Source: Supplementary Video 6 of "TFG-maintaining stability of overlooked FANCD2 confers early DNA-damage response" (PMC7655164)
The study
The authors compare two forms of the DNA-damage-response protein FANCD2, called V1 and V2, in human cells exposed to ultraviolet-B (UVB), and test whether the protein TFG (TRK-Fused Gene) affects either form.

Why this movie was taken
It is the TFG-knockdown condition, to be compared with control cells in another movie. Live U2OS cells with TFG silenced by lentiviral shRNA were co-transfected with GFP-FANCD2-V2 (green) and RFP-FANCD2-V1 (red), then imaged by confocal microscopy after UVB (the paper's live-imaging dose is 25 J/m2). Each colour reports where and how much of the tagged protein is present. Layout: green channel top left, red channel top right, merge bottom left; the bottom right is empty. The figure legend gives one image every 30 min, the methods say every 15 min; about 14 distinct images. No clock or scale bar is known, and the time of the first image after UVB is not stated for this movie.

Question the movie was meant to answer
In cells with reduced TFG, how do the intensity and distribution of each FANCD2 form change over time after UVB?

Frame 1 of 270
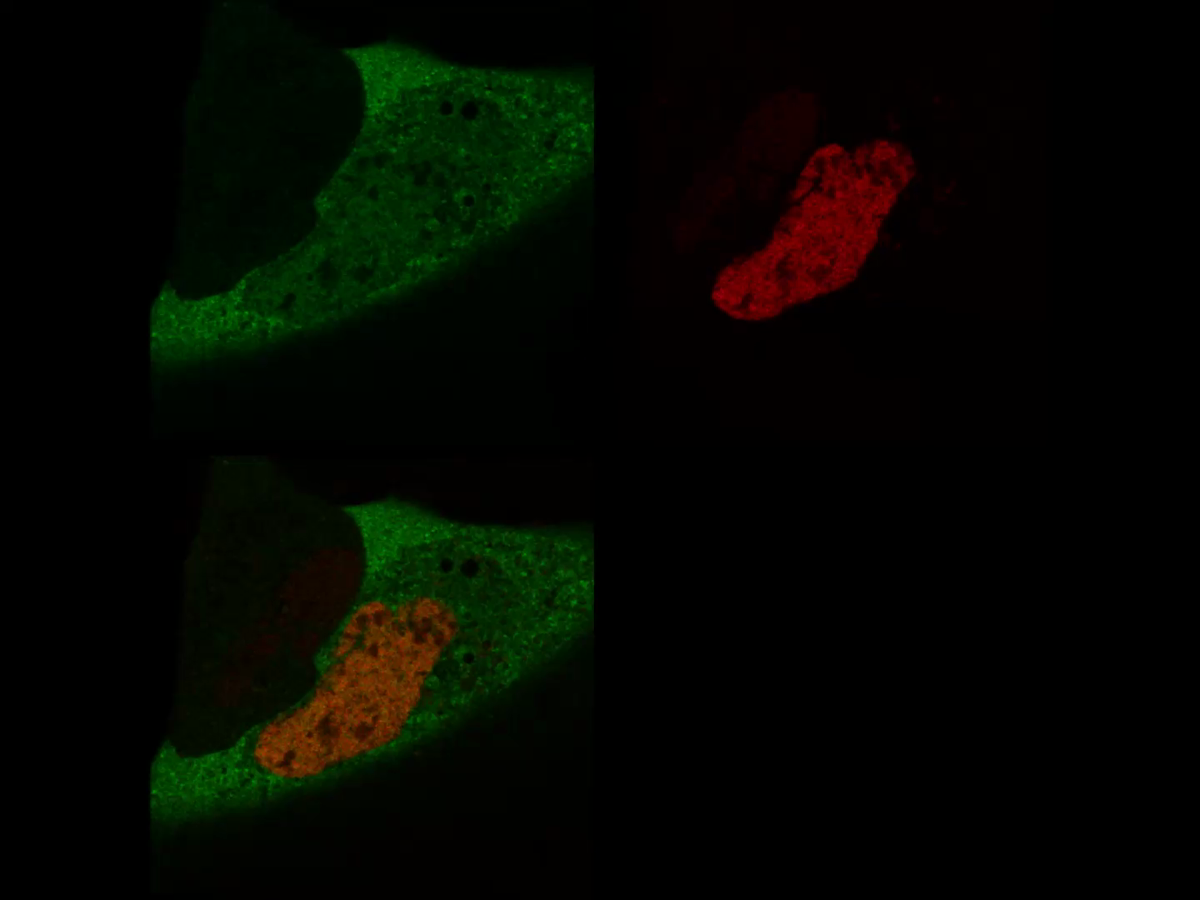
Two forms of FANCD2 are being followed in a U2OS cell with silenced TFG, to see whether each changes in amount or place after UVB. From other work, FANCD2 is monoubiquitinated by the Fanconi anaemia core complex when DNA damage stalls replication, then clamps onto DNA with its partner FANCI and helps repair and fork protection. TFG is best known for organizing ER exit sites, so how it would act on FANCD2 is the open question.

At this point the two forms are distributed very differently. RFP-V1 is almost wholly nuclear, filling an elongated, lobed nucleus but leaving dark gaps that are probably nucleoli and other compartments it cannot enter. It is finely mottled, without clear large repair foci. GFP-V2 occupies both nucleus and cytoplasm and is strongest in the outer cytoplasm, where it looks granular; it is excluded from round bodies that are probably vacuoles or lipid droplets. V2 in the nucleus is no brighter than in the surrounding cytoplasm, so it is not concentrated there.

The adjoining cell carries little of either protein, probably because it took up less plasmid. Since the time after UVB is unknown, this is a starting point for comparison, not an undamaged baseline, and brightness cannot be compared between the two tags.

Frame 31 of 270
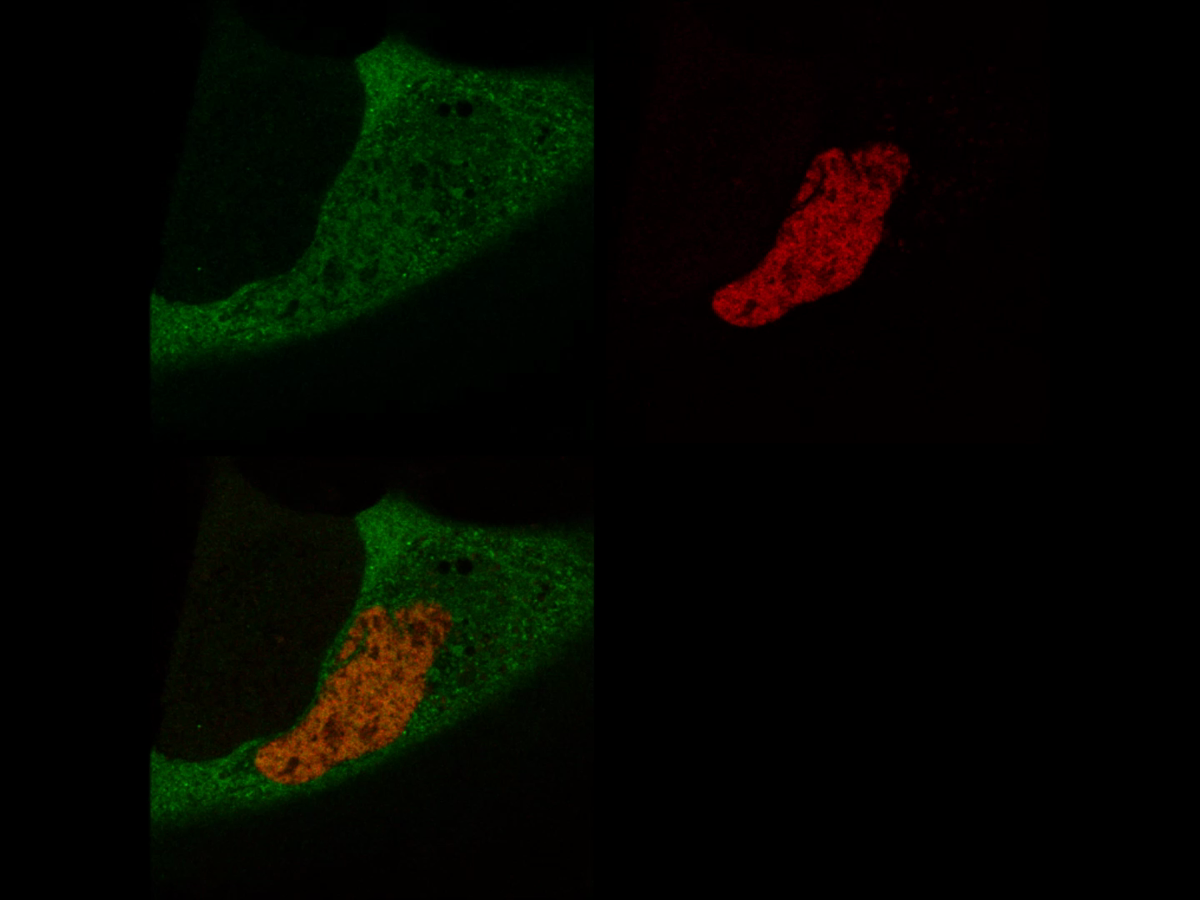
The expressing cell largely keeps its two FANCD2 pools in place, with a first small tilt of V2 toward the nucleus. GFP-V2 rises about 9% over the nucleus while the nearby cytoplasm slips by a few per cent, too little to call import, although the paired vacuole-like bodies keep their size, which argues against a large focal change. RFP-V1 rises about 11%, mottled and without large foci, in a slightly slimmer nucleus.

The sharper change is in the neighbour, which loses the confinement of V1 to its nucleus. Its weak RFP-V1 signal, clearly nuclear in the first image, is now spread evenly across the whole cell: the former nuclear area has dimmed by about half, the rest of the cell has brightened, and roughly four fifths of the total remains. V1 has therefore mostly dispersed rather than been destroyed, and a nucleus merely leaving the section would not brighten the cytoplasm.

Nuclear envelope breakdown on entering mitosis would do this within one interval; rupture or failure of the nuclear barrier in a damaged cell would look the same. No chromosomes are marked, so the choice is open. The smoother border between the cells suggests that their shapes are also changing.

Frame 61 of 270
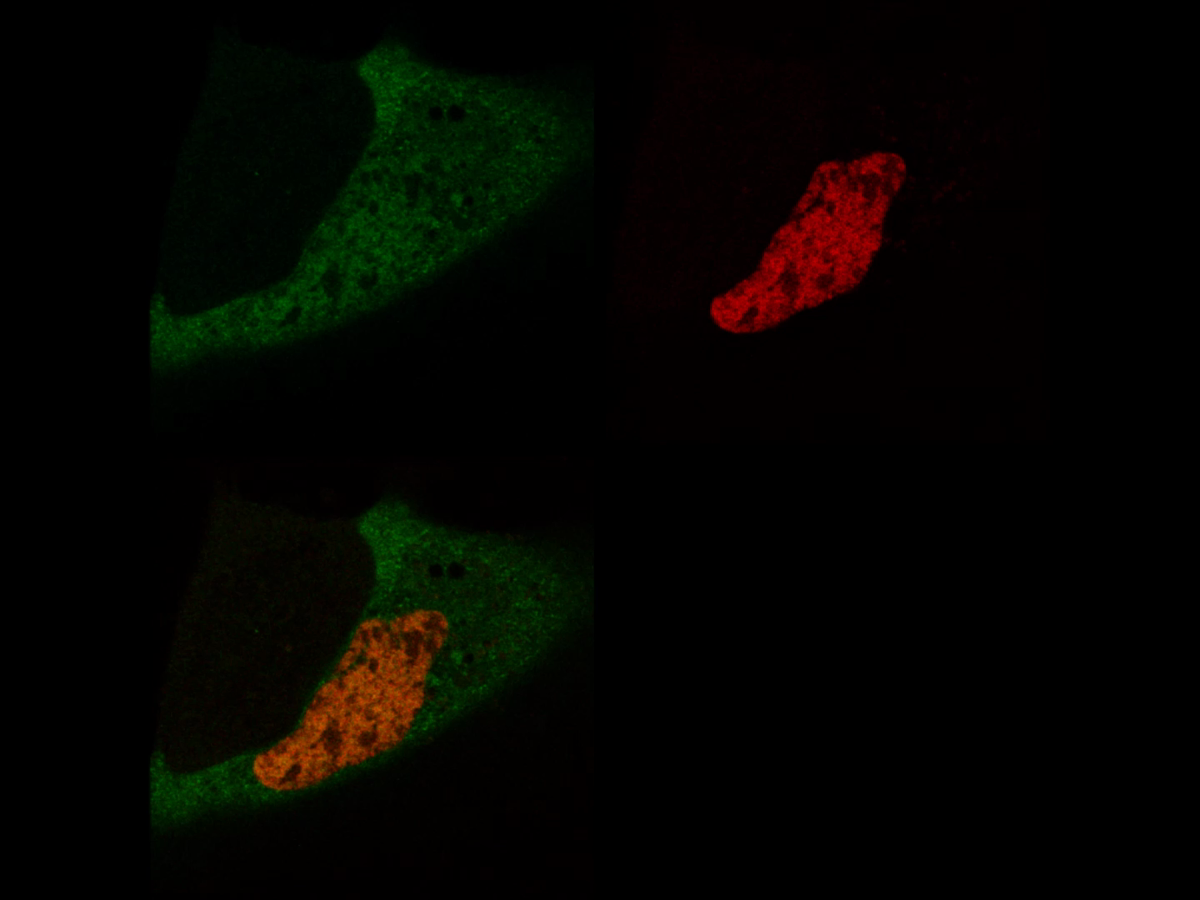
The balance of GFP-V2 is shifting from cytoplasm toward nucleus because the cytoplasm is losing it, while the V1 pool stays nuclear and grows brighter. V2 falls by about a fifth in the cytoplasm around the nucleus and more in the corner beside the neighbour, whereas nuclear V2 slips only about 5%, so the nucleus now stands out by about a third. The remaining cytoplasmic V2 is dimmer but keeps its granular texture, so no granular pool has been selectively lost. V2 and RFP-V1 share more of the same dark gaps, probably nucleoli, which supports real V2 signal inside the nucleus.

Cytoplasmic loss with nuclear retention explains this better than import, since nuclear V2 has not risen. Some exchange between the pools could still be hidden. The outer tip is also becoming narrower, so thinner cytoplasm may add to the dimming there, but the paired vacuole-like bodies remain sharp, arguing against a large focal shift.

RFP-V1 has gained about another 10% without large foci and in a nucleus of unchanged area, so this rise is not simple shrinkage. The cleft at one nuclear end has become shallower, probably through nuclear reshaping or a slightly different section. The neighbour still holds its V1 spread through the whole cell.

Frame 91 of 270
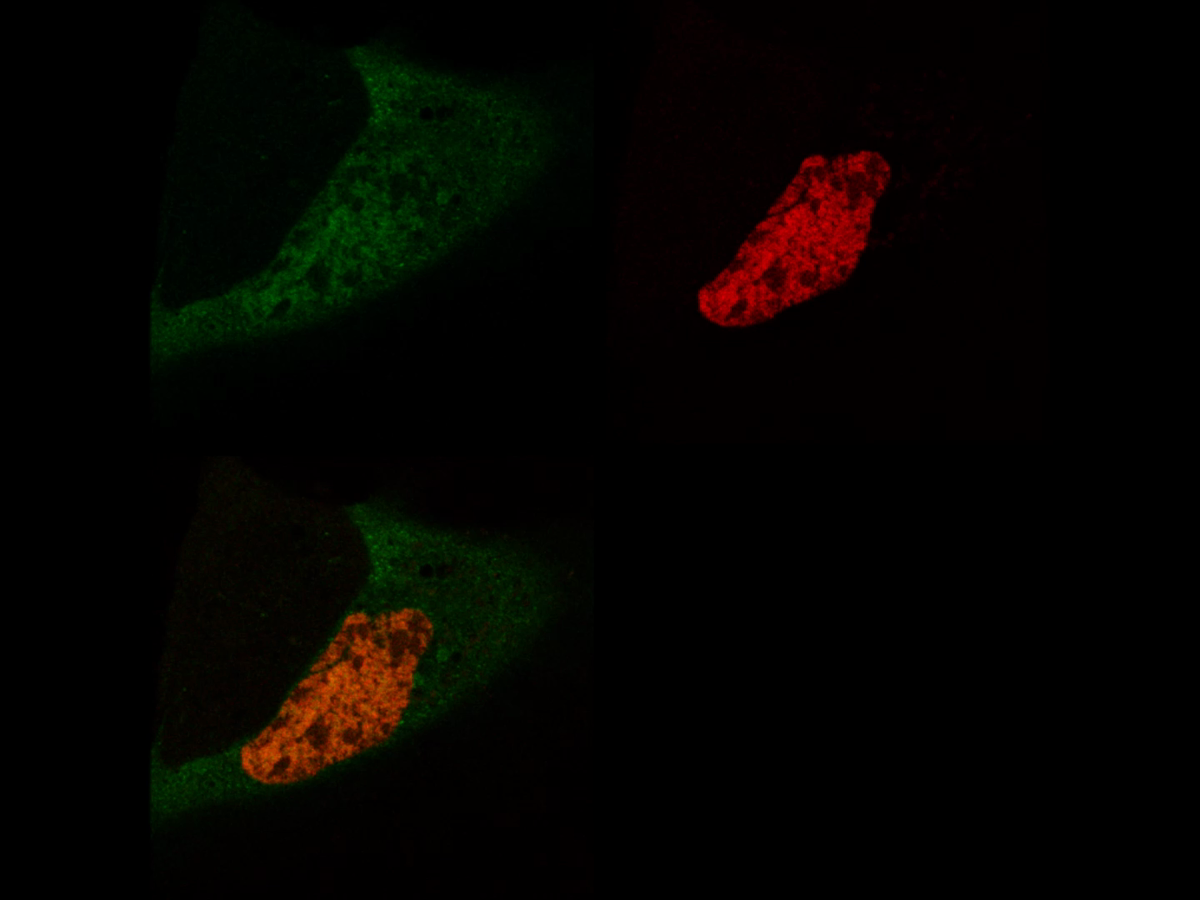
The expressing cell keeps losing cytoplasmic GFP-V2 while its nuclear pool largely holds, so V2 is now relatively nuclear-enriched, about 1.5 times the nearby cytoplasm. Cytoplasmic V2 has dropped by about another sixth, yet nuclear V2 has slipped too, by about 7%. Import alone therefore explains this less well than net cytoplasmic loss, perhaps through turnover, with V2 retained in the nucleus. Uniform bleaching would dim both compartments alike.

The cell is also pulling in its outer end: the tip that ran out of view now ends within it. Retraction, or lifting of a thin margin out of the plane, accounts for part of the dimming there, but not for the loss close to the nucleus. Of the paired vacuole-like bodies only one has shrunk, so any focal change is small or local.

RFP-V1 is slightly brighter in a nucleus that has become shorter and broader, so this section contains about 10% more V1 in total, which favours accumulation or RFP maturation over concentration by shrinkage. Its dark gaps are more distinct and the mottling coarser, but there are still no discrete repair foci. The narrow cleft along the side facing the neighbour persists and is probably a nuclear-envelope fold or a V1-poor zone.

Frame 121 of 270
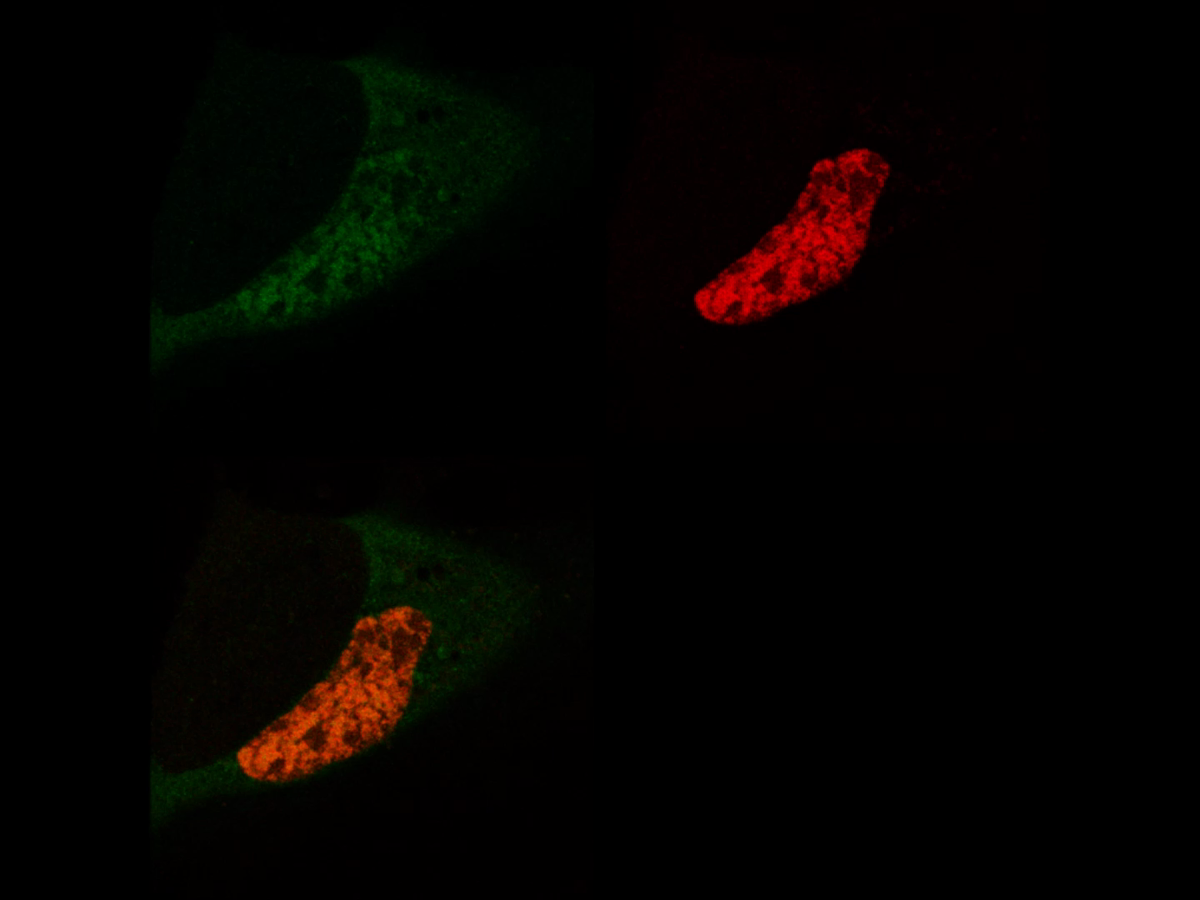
The expressing cell loses more cytoplasmic GFP-V2, leaving the nucleus as its clearest V2 compartment. Cytoplasmic V2 near the nucleus falls by about a quarter, while nuclear V2 dims by only about 6%. Because the nucleus has also shrunk, total V2 in the nuclear section is down by about a sixth, so retention slows the loss but does not prevent it. This again favours net loss over bulk import, although some bleaching of GFP could add to the dimming.

RFP-V1 rises by about 12% as the nuclear area in the section falls by about the same fraction, leaving total V1 unchanged. Here V1 is probably being concentrated in a narrower nucleus rather than added. Both forms trace the same coarser nuclear network around shared dark gaps. They probably occupy the same chromatin-rich nucleoplasm, but shared exclusion from nucleoli would look similar, so this does not show that they bind each other or damaged DNA. There are still no discrete repair foci.

The nucleus has narrowed and curved along the neighbour's more rounded border, and its side cleft is no longer distinct. The expressing cell keeps contracting: its outer tip has drawn further in and the strip of cytoplasm running beneath the neighbour has narrowed. Pressure from the neighbour could help shape the nucleus, but the cell's own retraction would do so too.

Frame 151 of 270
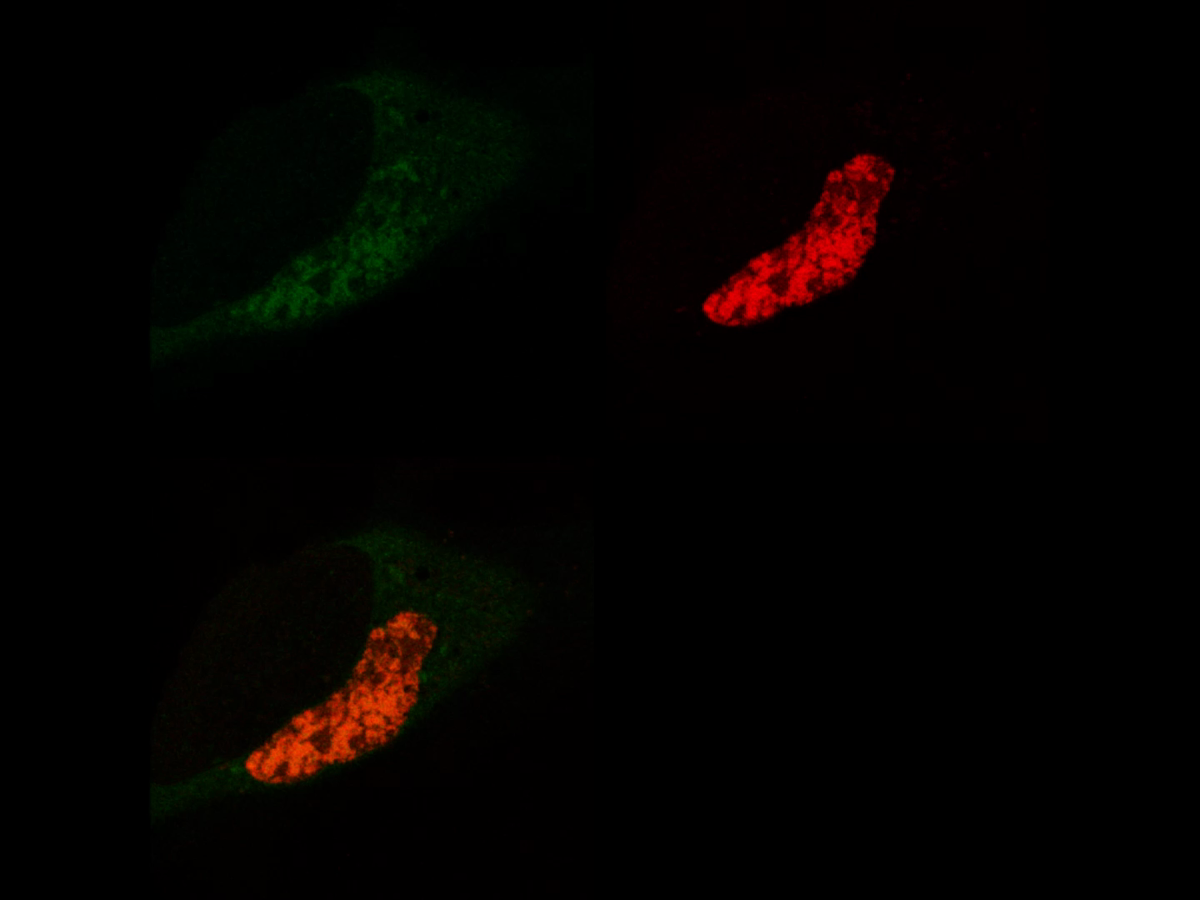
The neighbour rounds up and the expressing cell is squeezed along its flank. Since the last image the neighbour has pulled in its far corners and taken a smooth, domed outline pressing into the concave face of the nucleus. With its weak V1 still spread through the whole cell, rounding strengthens the case for mitosis, but it comes several images after V1 dispersed, so a delayed or failed division, or a dying cell, is also possible.

The expressing cell loses GFP-V2 from both compartments, by about a fifth in the cytoplasm and a tenth in the nucleus. Nuclear V2 is still relatively spared, but its total in the section is falling clearly. Turnover outpacing synthesis would explain that, as would GFP bleaching, and the persistence of V1 does not exclude bleaching because the two tags bleach at different rates.

RFP-V1 is about 8% brighter in a nucleus whose area has dropped by about 13%, so it is concentrated rather than increased. It is gathered into coarser, brighter patches in the lower and middle nucleus, separated by wider gaps, while the end near the upper cytoplasm stays V1-poor apart from a bright cap. V2 follows the same pattern, so the nuclear interior itself is probably reorganizing, perhaps through chromatin compaction as the nucleus is deformed. These irregular patches are not discrete repair foci.

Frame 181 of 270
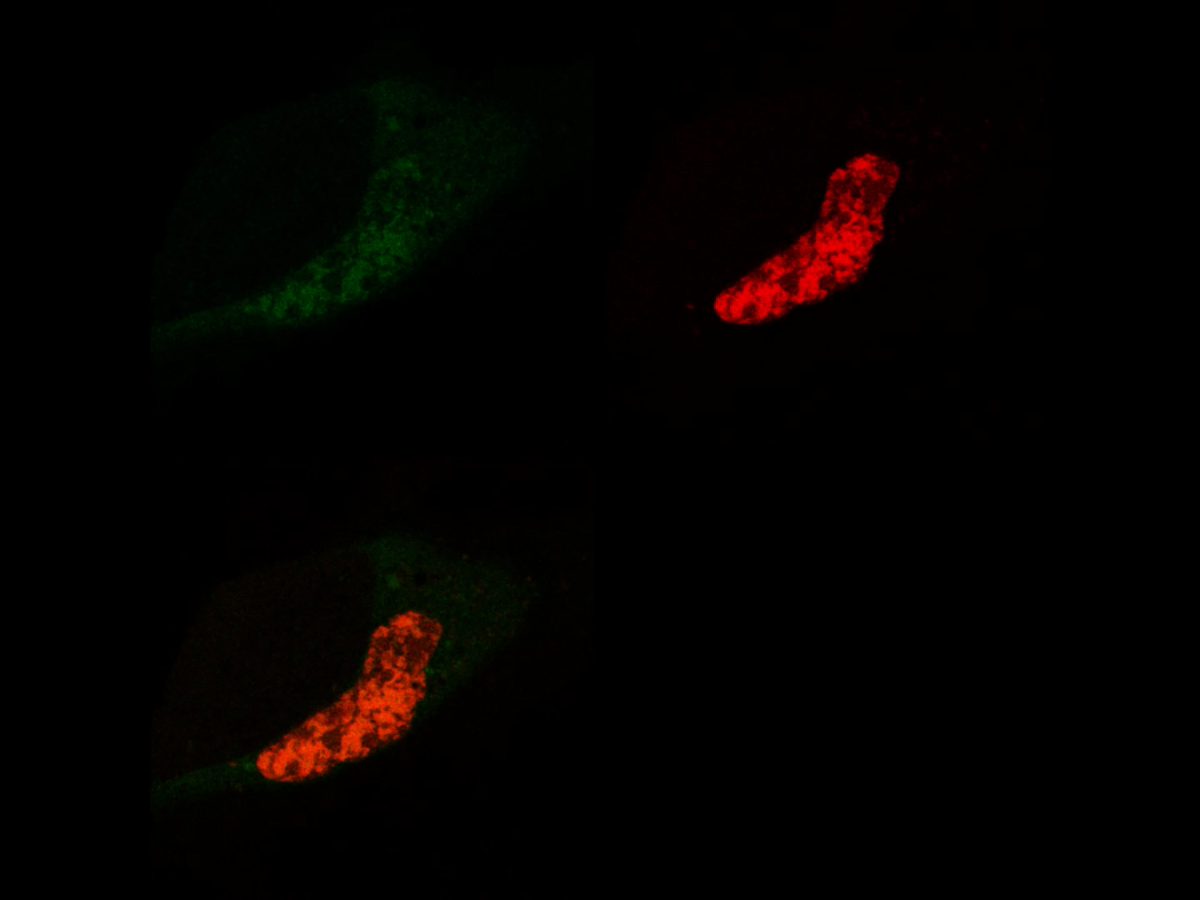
The expressing cell goes on losing GFP-V2 from nucleus and cytoplasm together, while its RFP-V1 pool stays strong. V2 has faded again in the upper cytoplasm, and its nuclear network is dimmer too, although the nucleus remains the clearest V2 compartment. Parallel loss fits either a falling total amount of V2 or GFP bleaching, and this cell alone cannot separate them. It gives no support to new import, which should have raised nuclear V2.

The V1 network has settled rather than coarsened further. The same large gaps in the middle of the nucleus and the V1-poor zone near its upper end persist from the last note, so they are probably stable nuclear compartments, such as nucleoli or V1-poor chromatin, and V1 has still not gathered into discrete repair foci.

The nucleus has shortened slightly at its lower end, and the thin cytoplasmic tip over the neighbour looks blunter, perhaps through slight retraction, though fading V2 also makes that edge harder to see.

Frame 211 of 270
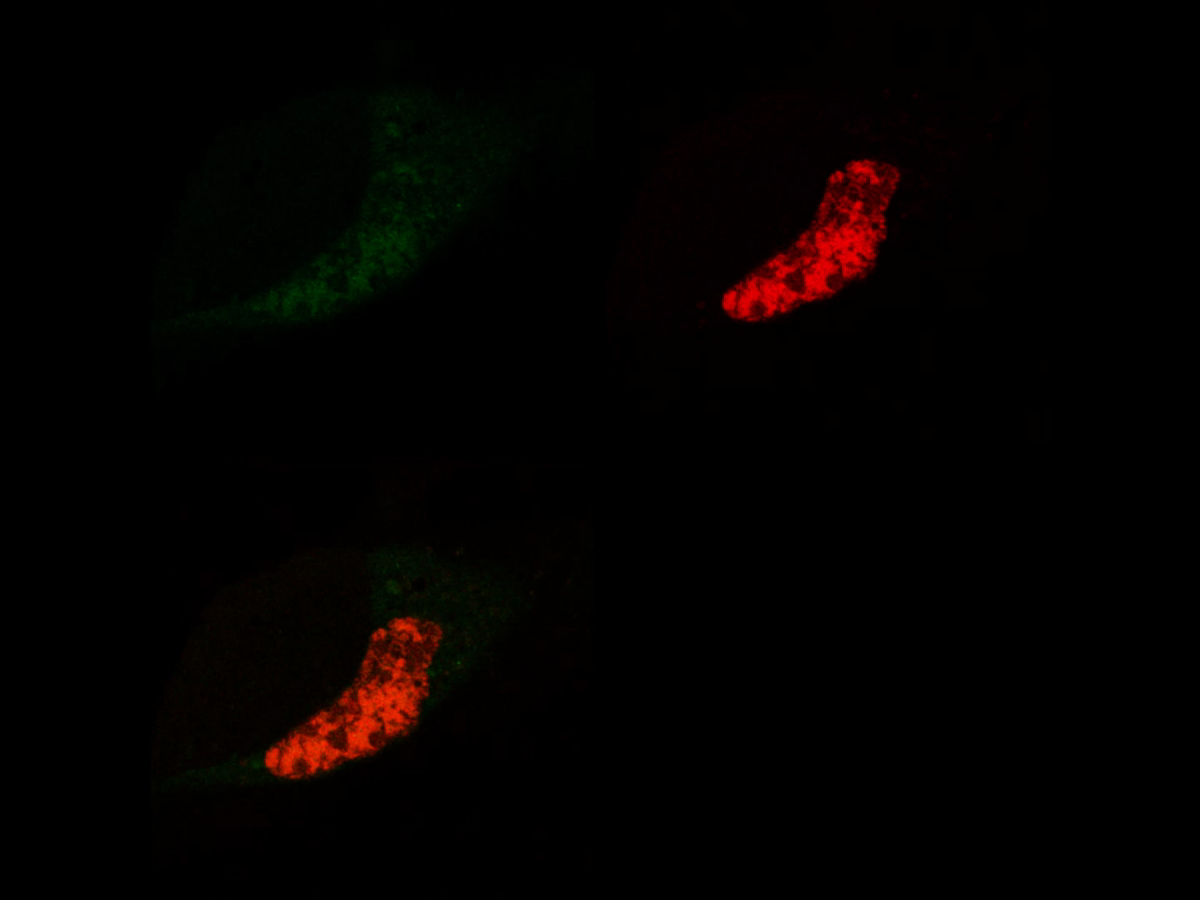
The expressing cell has lost still more GFP-V2 from both compartments, while RFP-V1 stays in the nucleus at nearly unchanged strength, so the two forms continue to diverge. V2 falls by about a fifth in the nucleus and a quarter in the cytoplasm, with no sign of V2 moving inward. The gradual, cell-wide decline still fits turnover outpacing synthesis or GFP bleaching; only control cells imaged the same way could show whether TFG loss contributes.

V1 has stopped gaining: its mean signal is about 3% lower, so it is holding or beginning to slip. Within the nucleus it surrounds rounder, better-defined gaps, two along the outer side and one near the lower end. Their persistence and rounded outline make nucleoli more likely than random chromatin-poor spaces. The V1-poor zone at the upper end also persists, and there are still no discrete repair foci. The nucleus has shortened slightly at both ends without becoming brighter, so shrinkage is no longer concentrating V1. The neighbour remains rounded against it and shows no division.

